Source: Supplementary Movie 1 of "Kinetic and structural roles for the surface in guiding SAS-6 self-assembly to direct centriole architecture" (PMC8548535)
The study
The authors use a gentle form of high-speed atomic force microscopy (PORT-HS-AFM) to watch single molecules of SAS-6, a centriole protein, on a flat surface. It is a cell-free experiment with purified recombinant Chlamydomonas reinhardtii SAS-6 lacking its unstructured C-terminal part. The protein is a homodimer in solution, with a globular head region and a long coiled-coil 'spoke'.

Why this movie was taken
It is part of the basic description of how the protein behaves on a surface. Protein was injected into buffer over freshly cleaved mica (about 120 nM final, 6-10 °C). There is no fluorescent marker: colour represents height, from dark (low) to bright (high). In single homodimers the head is the bright spot and the spoke the thinner, dimmer line. The main field is on the left; labelled, enlarged insets of individual events appear on the right in part of the movie. Frames are about 2.5 s apart; the printed clock runs from 97.3 to 286.7 s after recording began. Scale bar 100 nm.

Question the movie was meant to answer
What do SAS-6 molecules on the surface do over time, and how, if at all, do they interact with each other?

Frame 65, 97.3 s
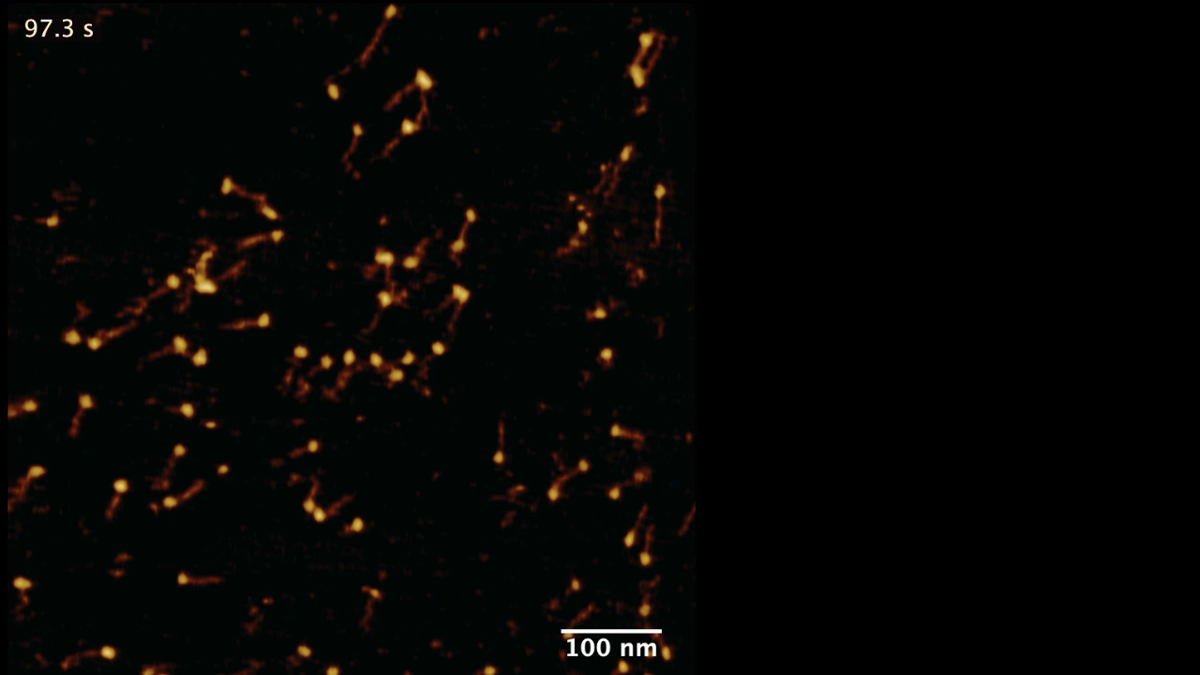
SAS-6 is the building block of the centriolar cartwheel, the scaffold that helps set the centriole's ninefold symmetry. Two chains wind together through their coiled coils into a stable homodimer, giving one long spoke with a globular head region that carries both N-terminal domains. From other work, heads of neighbouring dimers bind each other weakly, and nine dimers can close into a ring with spokes radiating outward. In solution at about 120 nM, such weak contacts should rarely build oligomers; holding dimers on a surface should raise their local concentration and restrict their orientations. The experiment asks whether adsorbed dimers stay put, move or leave, and whether they join, separate and build larger assemblies.

By 97 s, mica has already captured dozens of dimers, mostly singles: one tall head and one thin spoke roughly 40 nm long, pointing in varied directions. Some molecules crowd together. A few taller, broader heads carry more than one spoke, so they are probably oligomers joined head to head, though chance overlap is possible. The central row of heads is mostly spaced about 25 nm apart, too far for direct head binding, so these may be separate neighbours. I see no complete ring, and one frame cannot show whether any contact lasts.

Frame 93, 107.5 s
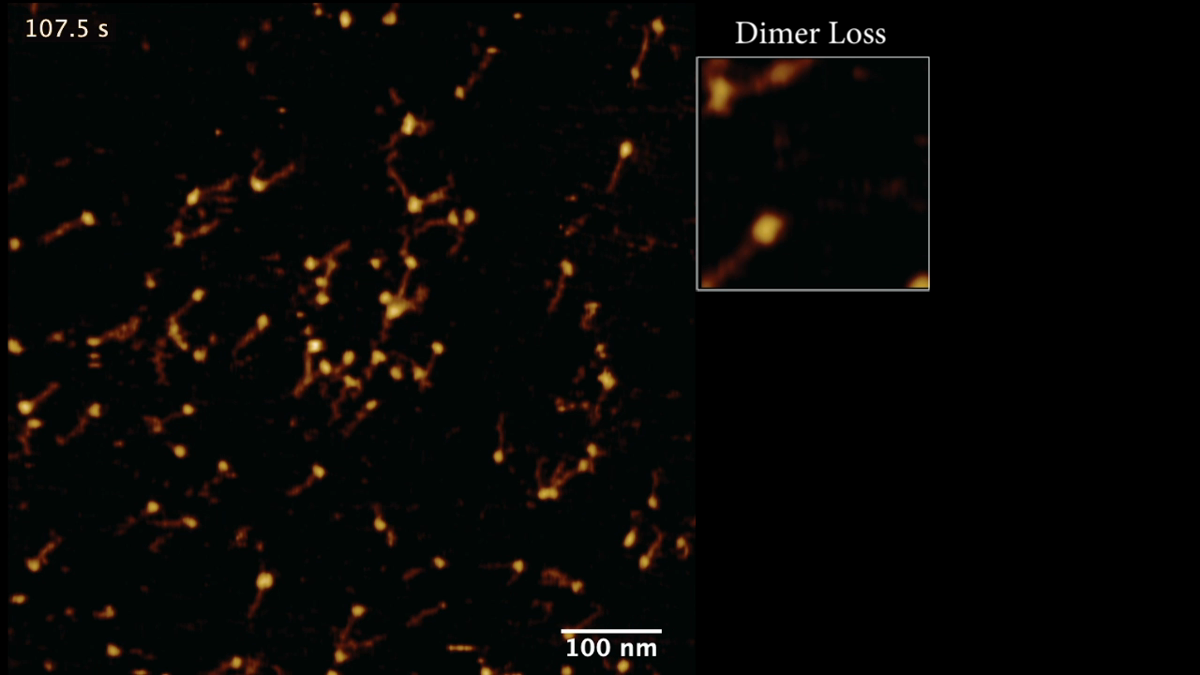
The head-to-head bond between SAS-6 dimers proves reversible within seconds. In the enlarged event, two dimers share one broad, tall head with two spokes splayed from it, and this shape survives at 99.8 and 102.4 s although the pair shifts and turns, which argues for a real bond over chance overlap. By 105.0 s the double head is gone and two separate heads lie a spoke's length apart; by 107.5 s one single dimer is left in that area. The weak contact between N-terminal domains has probably broken while each coiled coil held, freeing whole dimers to slide away or return to solution. At 2.5 s per frame, I cannot tell which, or whether the remaining dimer came from the pair; the scanning tip may also have helped.

Most singles have changed place or angle, yet a few barely move, so mica holds dimers unevenly. The central row has loosened into a disordered cluster, supporting separate neighbours rather than a bonded chain.

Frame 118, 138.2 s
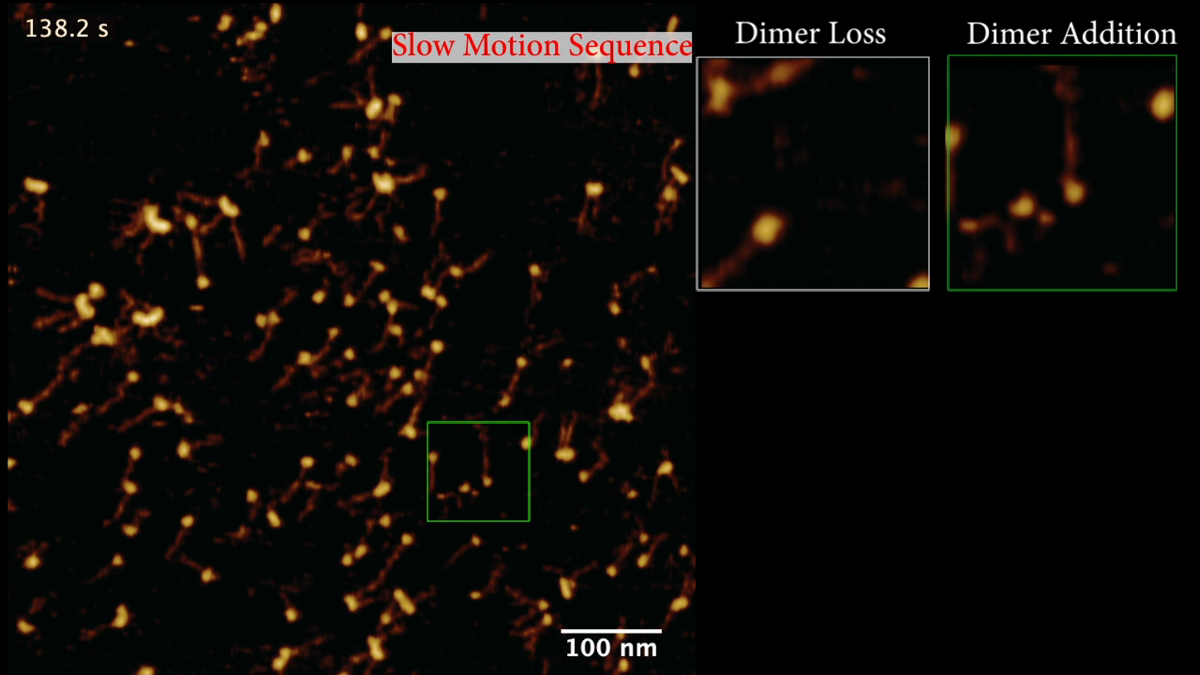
SAS-6 is now shifting from mostly single dimers toward small oligomers as its surface population grows. Mica has kept capturing dimers from solution, so the field is visibly more crowded than at 107.5 s. Broad double heads become more common by about 128 s. By 138 s several heads toward the upper left are elongated or curved, some with several spokes fanning from one side. Crowding probably raises the encounter rate until weak head-to-head bonds form faster than they break. The curvature fits the fixed angle between neighbouring heads known from SAS-6 structures, so these are probably partial rings of a few dimers; none is closed. Singles still move too far between frames for me to follow most individual joining events.

In the newly marked "addition" area, a dimer with a full-length spoke has its head about 20 nm from a neighbouring head. They are still separate, so binding has not yet occurred.

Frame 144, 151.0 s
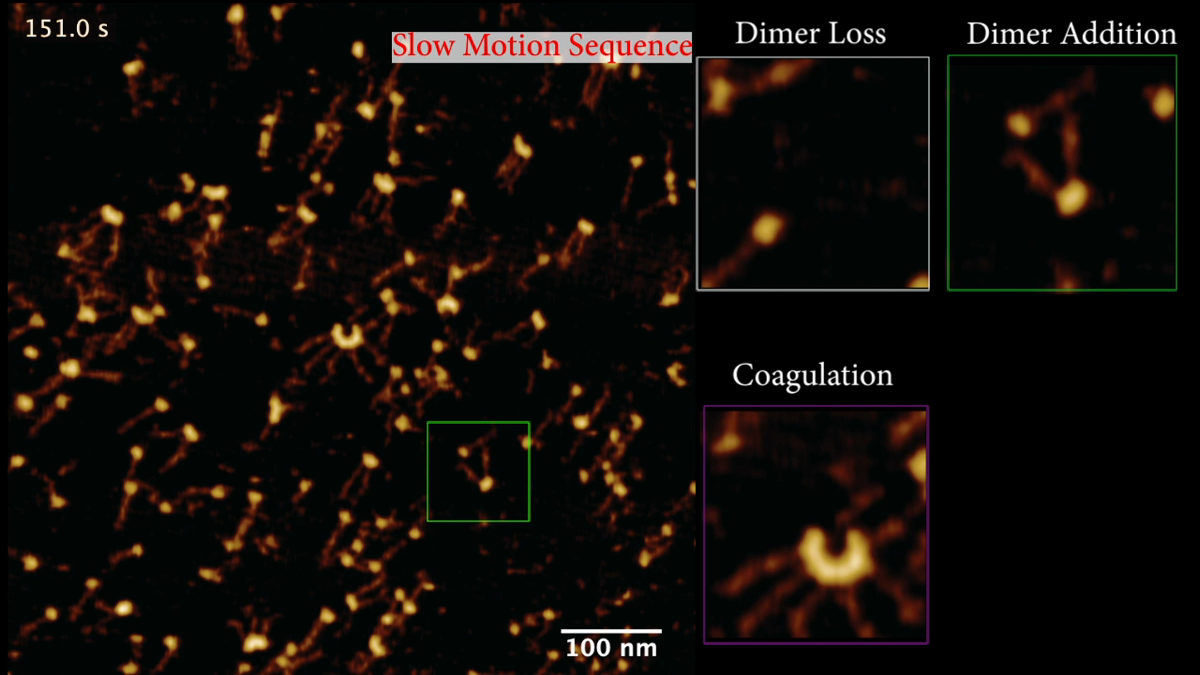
SAS-6 now grows in two ways: a single dimer joins another, and one oligomer fuses with another. In the "addition" area, the dimer with the upright spoke gains a partner by 140.8 s: its head broadens and a second spoke splays from it. The pair holds through 151.0 s, outlasting the earlier pair's observed life, while another dimer nearby stays unbound.

In the "coagulation" area, a short elongated head at 143.4 s is replaced by a curved, many-spoked arc at 145.9 s, too fast to see how. A separate, smaller elongated head, probably a pair, lies beside one end. By 148.5 s the two are one continuous hook, and by 151.0 s a regular U with about six or seven spokes pointing outward. The arc is about 17 nm across along its crest and about 29 nm across its outer edge, which the tip broadens; this brackets the roughly 22 nm hub of the native cartwheel (PMC5376648). It is therefore probably a ring lacking one to three dimers, since truncated Chlamydomonas SAS-6 forms both eight- and ninefold cartwheels in solution (PMC5376648). Fusion lets assembly skip single-dimer steps, and the fixed angle between heads probably guides the curvature.

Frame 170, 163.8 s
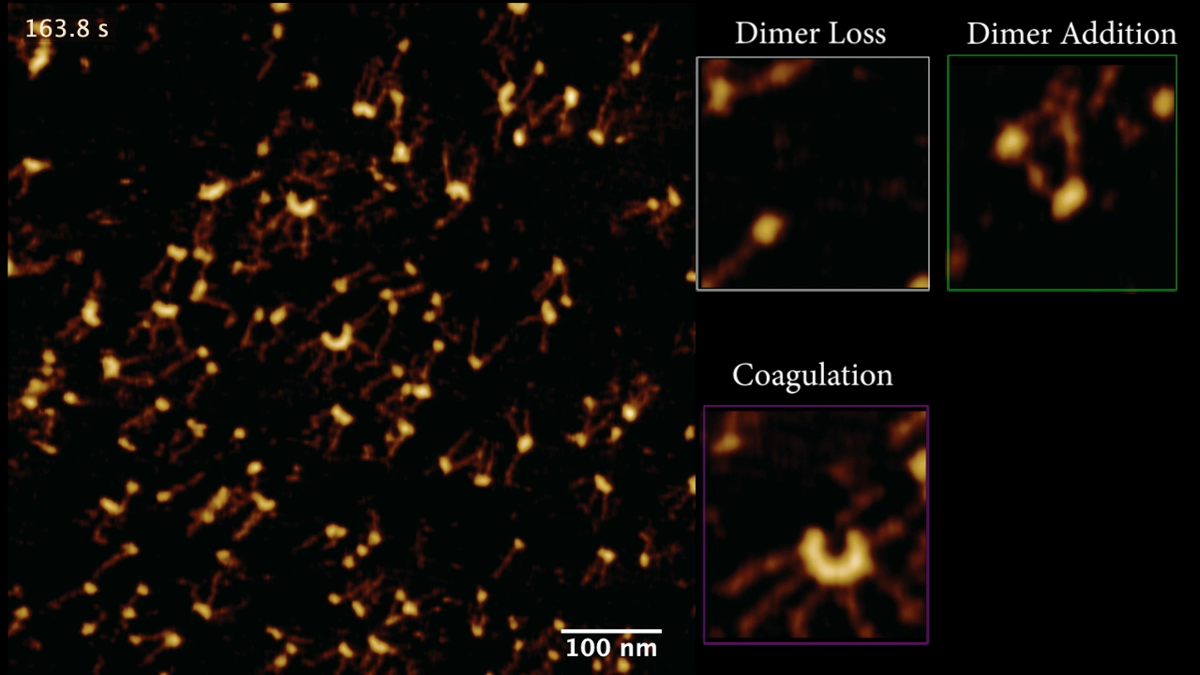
SAS-6 assembly now looks like a back-and-forth process, with partial rings growing in one place and giving up ground in another. Above and to the left of the large U, a small head, probably a pair, lengthens into a curved one by 158.7 s. By 163.8 s it is a crescent with about four or five spokes, at nearly the same spot. It has probably recruited dimers one or two at a time, though 2.5 s frames hide the individual joining steps.

The U itself persists, but looks almost closed at 158.7 s, with a spoke pointing toward the former gap. It is open again at 161.3 s and a shallower hook by 163.8 s. A dimer may have briefly filled the gap and left, or the arc may have flexed; one frame cannot establish a closed ring.

In the "addition" area, the bonded pair is still there at 156.2 s. By 158.7 s its head is longer and carries about three spokes, so it has probably become a trimer, and it stays in place through 163.8 s. The neighbouring head broadens at 156.2 s, looks single again at 158.7 s and is elongated by 161.3 s, so its pairing is probably lost and regained. The enlargements are held images by the end and do not show these later steps.

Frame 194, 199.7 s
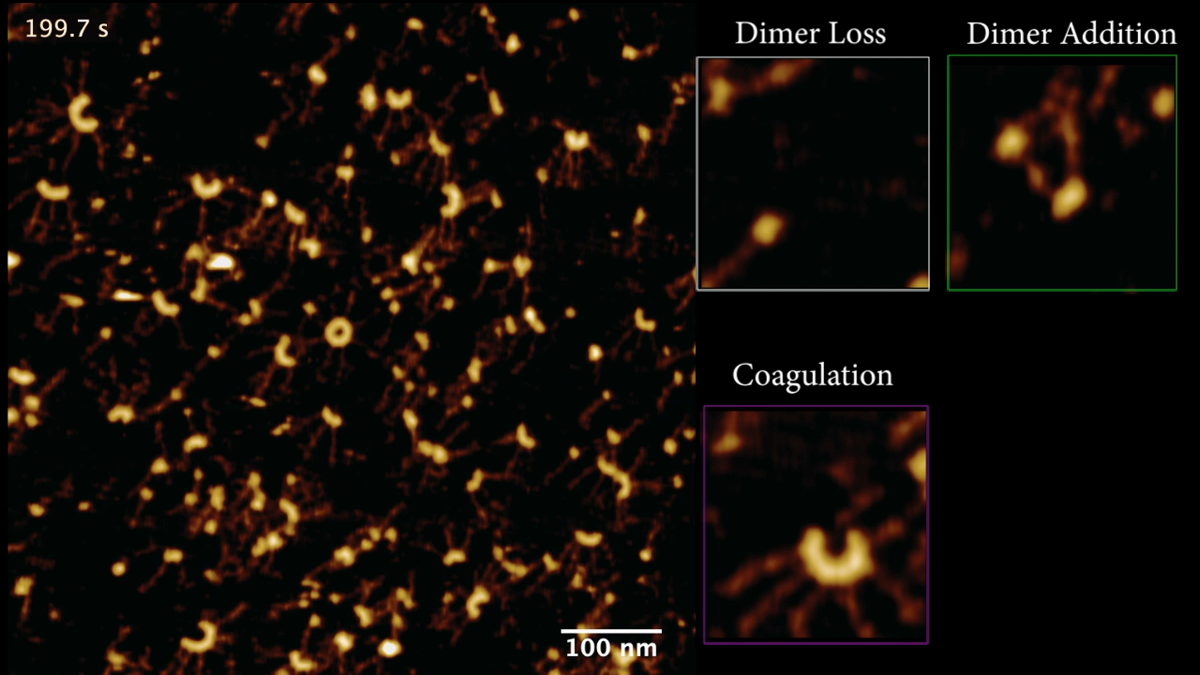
SAS-6 has now closed a ring, and the ring lasts. The U formed by coagulation is still open at 169.0 s. At 171.5 s it is nearly complete but uneven, at 174.1 and 176.6 s it is a spiral-like C with one end hooked past the other, and by 179.2 s it is a smooth ring with a central hole, in the same place. Incoming dimers or a small oligomer probably filled the gap, followed by rearrangement of the overlapping ends; the frames do not resolve which dimers came from where.

The ring measures about 17 nm across its crest. When scans from 179.2 to 199.7 s are combined, eight spokes stand at fixed angles around it. It is therefore probably an eight-dimer ring, although a ninth spoke could be hidden; truncated Chlamydomonas SAS-6 forms both eight- and ninefold cartwheels in solution (PMC5376648).

The ring stays intact through 199.7 s, while nearby arcs keep changing. Below it, a short head is a U by 174.1 s and a C through 181.8 s, then is short again by 184.3 s. The upper crescent also shortens, while its left-hand neighbour becomes a cup. Closure probably stabilises the assembly: an arc's end dimer leaves by breaking one head contact, but a ring's dimer must break two. One ring is suggestive, not proof.

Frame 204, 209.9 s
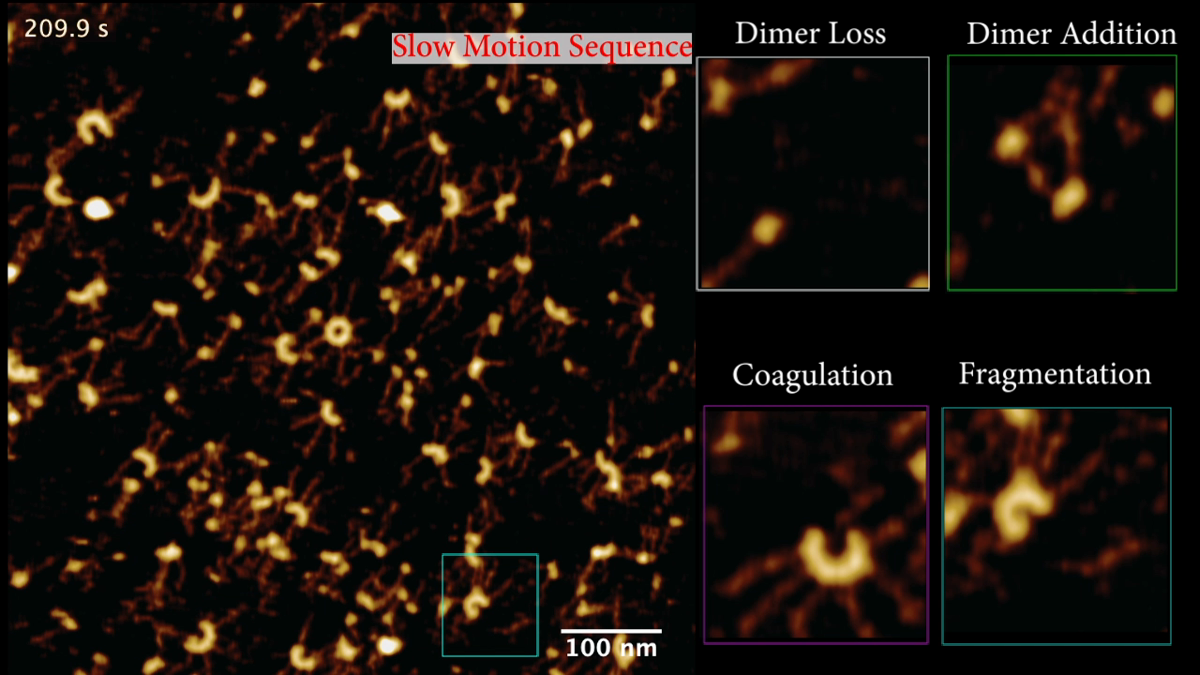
The closed SAS-6 ring holds while open arcs around it still turn and remodel. The ring keeps its central hole and almost the same position in every scan, with spokes radiating all round at 207.4 s, now about 28 s after closure. That supports closure as stabilising, and many spokes gripping mica probably help to anchor it.

The large arc at the upper left instead swings its gap by roughly a quarter turn and shifts slightly. It is a regular horseshoe at 207.4 s but a more uneven hook by 209.9 s. Keeping its curvature while turning suggests that several bonded dimers move as one body, though exchange at the ends is possible. The arc beside the ring has lengthened into a fuller C, so it is probably regaining dimers.

In the "fragmentation" area, a curved oligomer with several spokes becomes a more irregular hook by 209.9 s, yet its head band is still continuous. It may be strained or flexing; no break has occurred yet.

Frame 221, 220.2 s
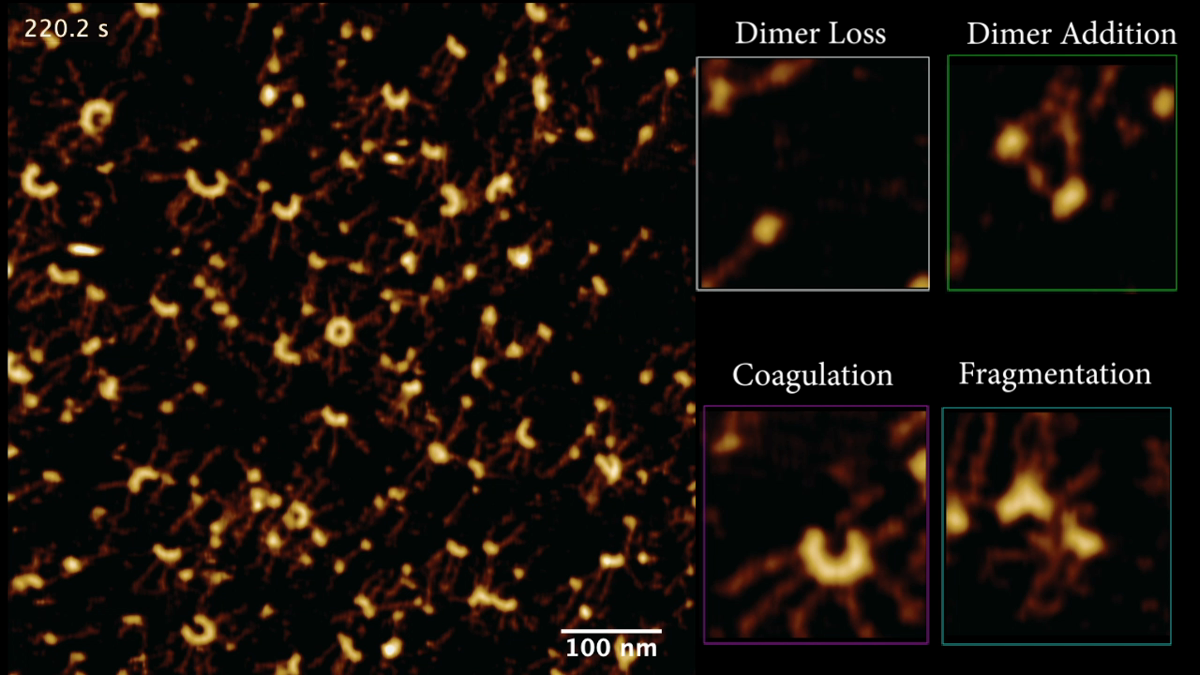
A SAS-6 oligomer now breaks in the middle, reversing coagulation, and the pieces then rejoin in a different shape. In the "fragmentation" area, the strained-looking hook of 209.9 s has become two separate pieces by 212.5 s, their heads over 30 nm apart and each still carrying several spokes. One internal head-to-head contact probably failed, so the arc lost a bonded group rather than a single end dimer. Uneven grip by mica may have pulled on that contact, and the scanning tip could have helped. The pieces draw closer at 215.0 and 217.6 s, and by 220.2 s they form one continuous, wavy head band whose two halves bend in opposite directions. The break was therefore soon followed by a new join, but not by a return to the original hook.

The horseshoe at the upper left looks closed at 217.6 s, but by 220.2 s one end is turned inward beside a gap, so the closure was at best momentary. The arc below it becomes a fuller C, and the arc beside the original ring changes shape again. That ring stays intact about 41 s after closure, further supporting its greater stability.

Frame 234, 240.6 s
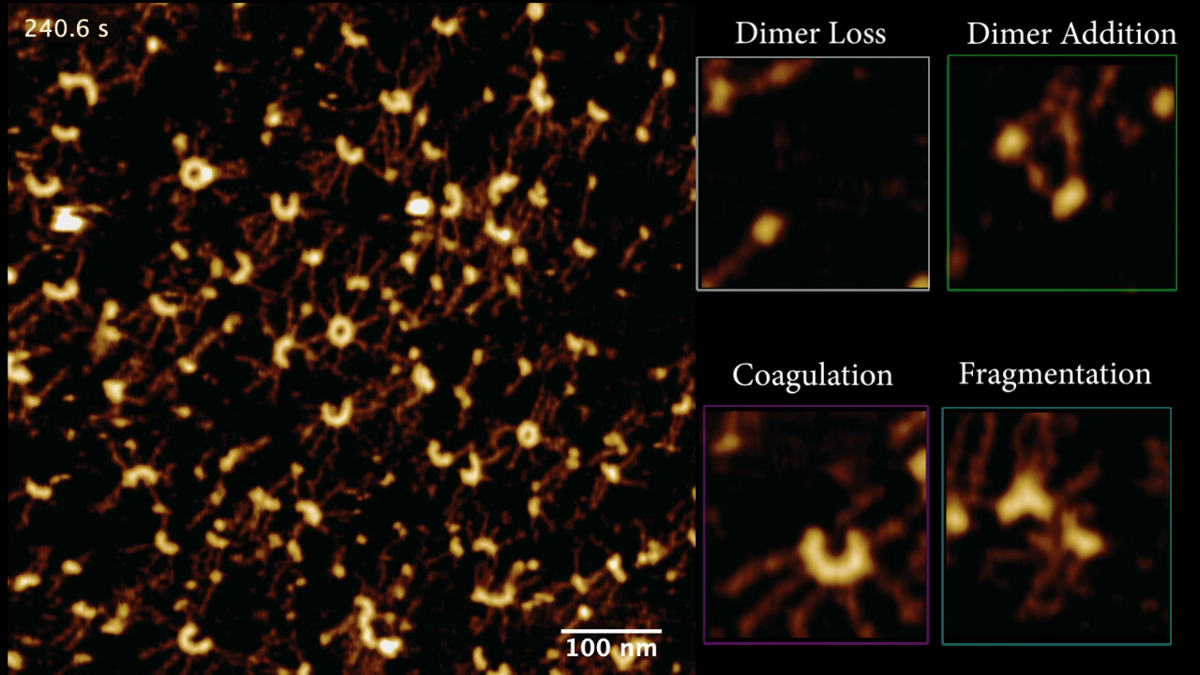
SAS-6 now closes two more rings, so the first was not a lone accident. To the lower right of the original ring, a C-shaped arc still open at 222.7 s is a ring by 225.3 s and holds through 240.6 s. At about 13 nm across its crest it is clearly smaller than the original ring, at about 17 nm, so it probably holds fewer dimers. Above and to the left, an open arc deepens into a U by 230.4 s, with a small head beside its open end. At 233.0 s one end is thickened, and by 235.5 s the U is a closed ring that still holds at 240.6 s, with a tall lump on its rim. A last dimer or small oligomer probably filled the gap, but its binding falls between scans.

The upper-left horseshoe, nearly complete at 220.2 s, is irregular at 222.7 s, and by 225.3 s two short arcs lie apart near that spot, probably its halves. Meanwhile the original ring persists about 61 s after closure, which fits the idea that joining the ends stabilises the structure.

The pieces that rejoined after fragmentation persist as one S-shaped band. Two arcs joined with opposite curvature cannot close as they stand, so this may be a dead end unless it breaks. Between the original and upper-left rings, a short head grows into a new crescent by 240.6 s.

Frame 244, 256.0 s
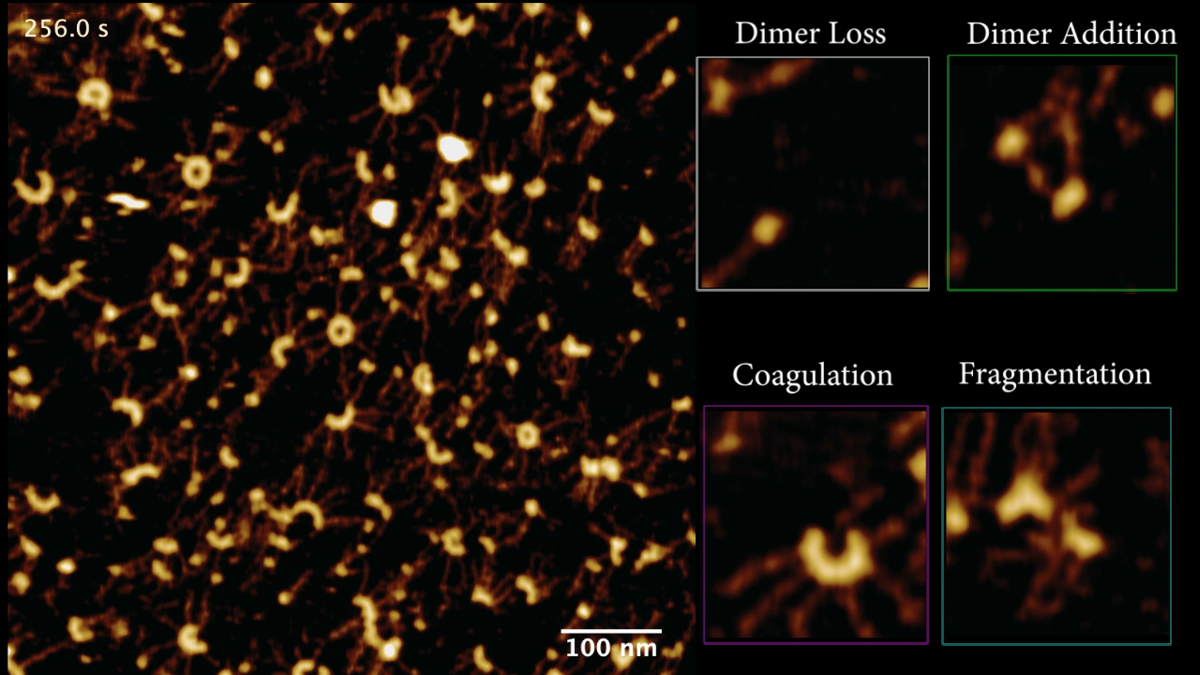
SAS-6 appears to close a fourth ring while its three earlier rings hold. In the upper-left corner, an irregular, angular arc gains a thickened end by 245.8 s, becomes a smooth hook by 248.3 s, curls inward by 250.9 s and nearly closes by 253.4 s. At 256.0 s it encloses a central hole, with spokes radiating around it. It probably took up a neighbouring small oligomer or dimers, then let the head-to-head angle draw its ends together. A single scan cannot show that this closure will last.

The original ring is intact about 77 s after closure, and the two newer ones persist for roughly 20 and 31 s. The open arcs remain changeable. The new crescent between the rings straightens at 243.2 s, shortens, then curves again by 256.0 s, and the U below the original ring becomes a shallower hook. The S-shaped band holds through 250.9 s, about 28 s after it took shape, then is two separate pieces by 253.4 s, so fragmentation can undo an unclosable assembly and return its arcs for further growth. This contrast further supports closure as stabilising.

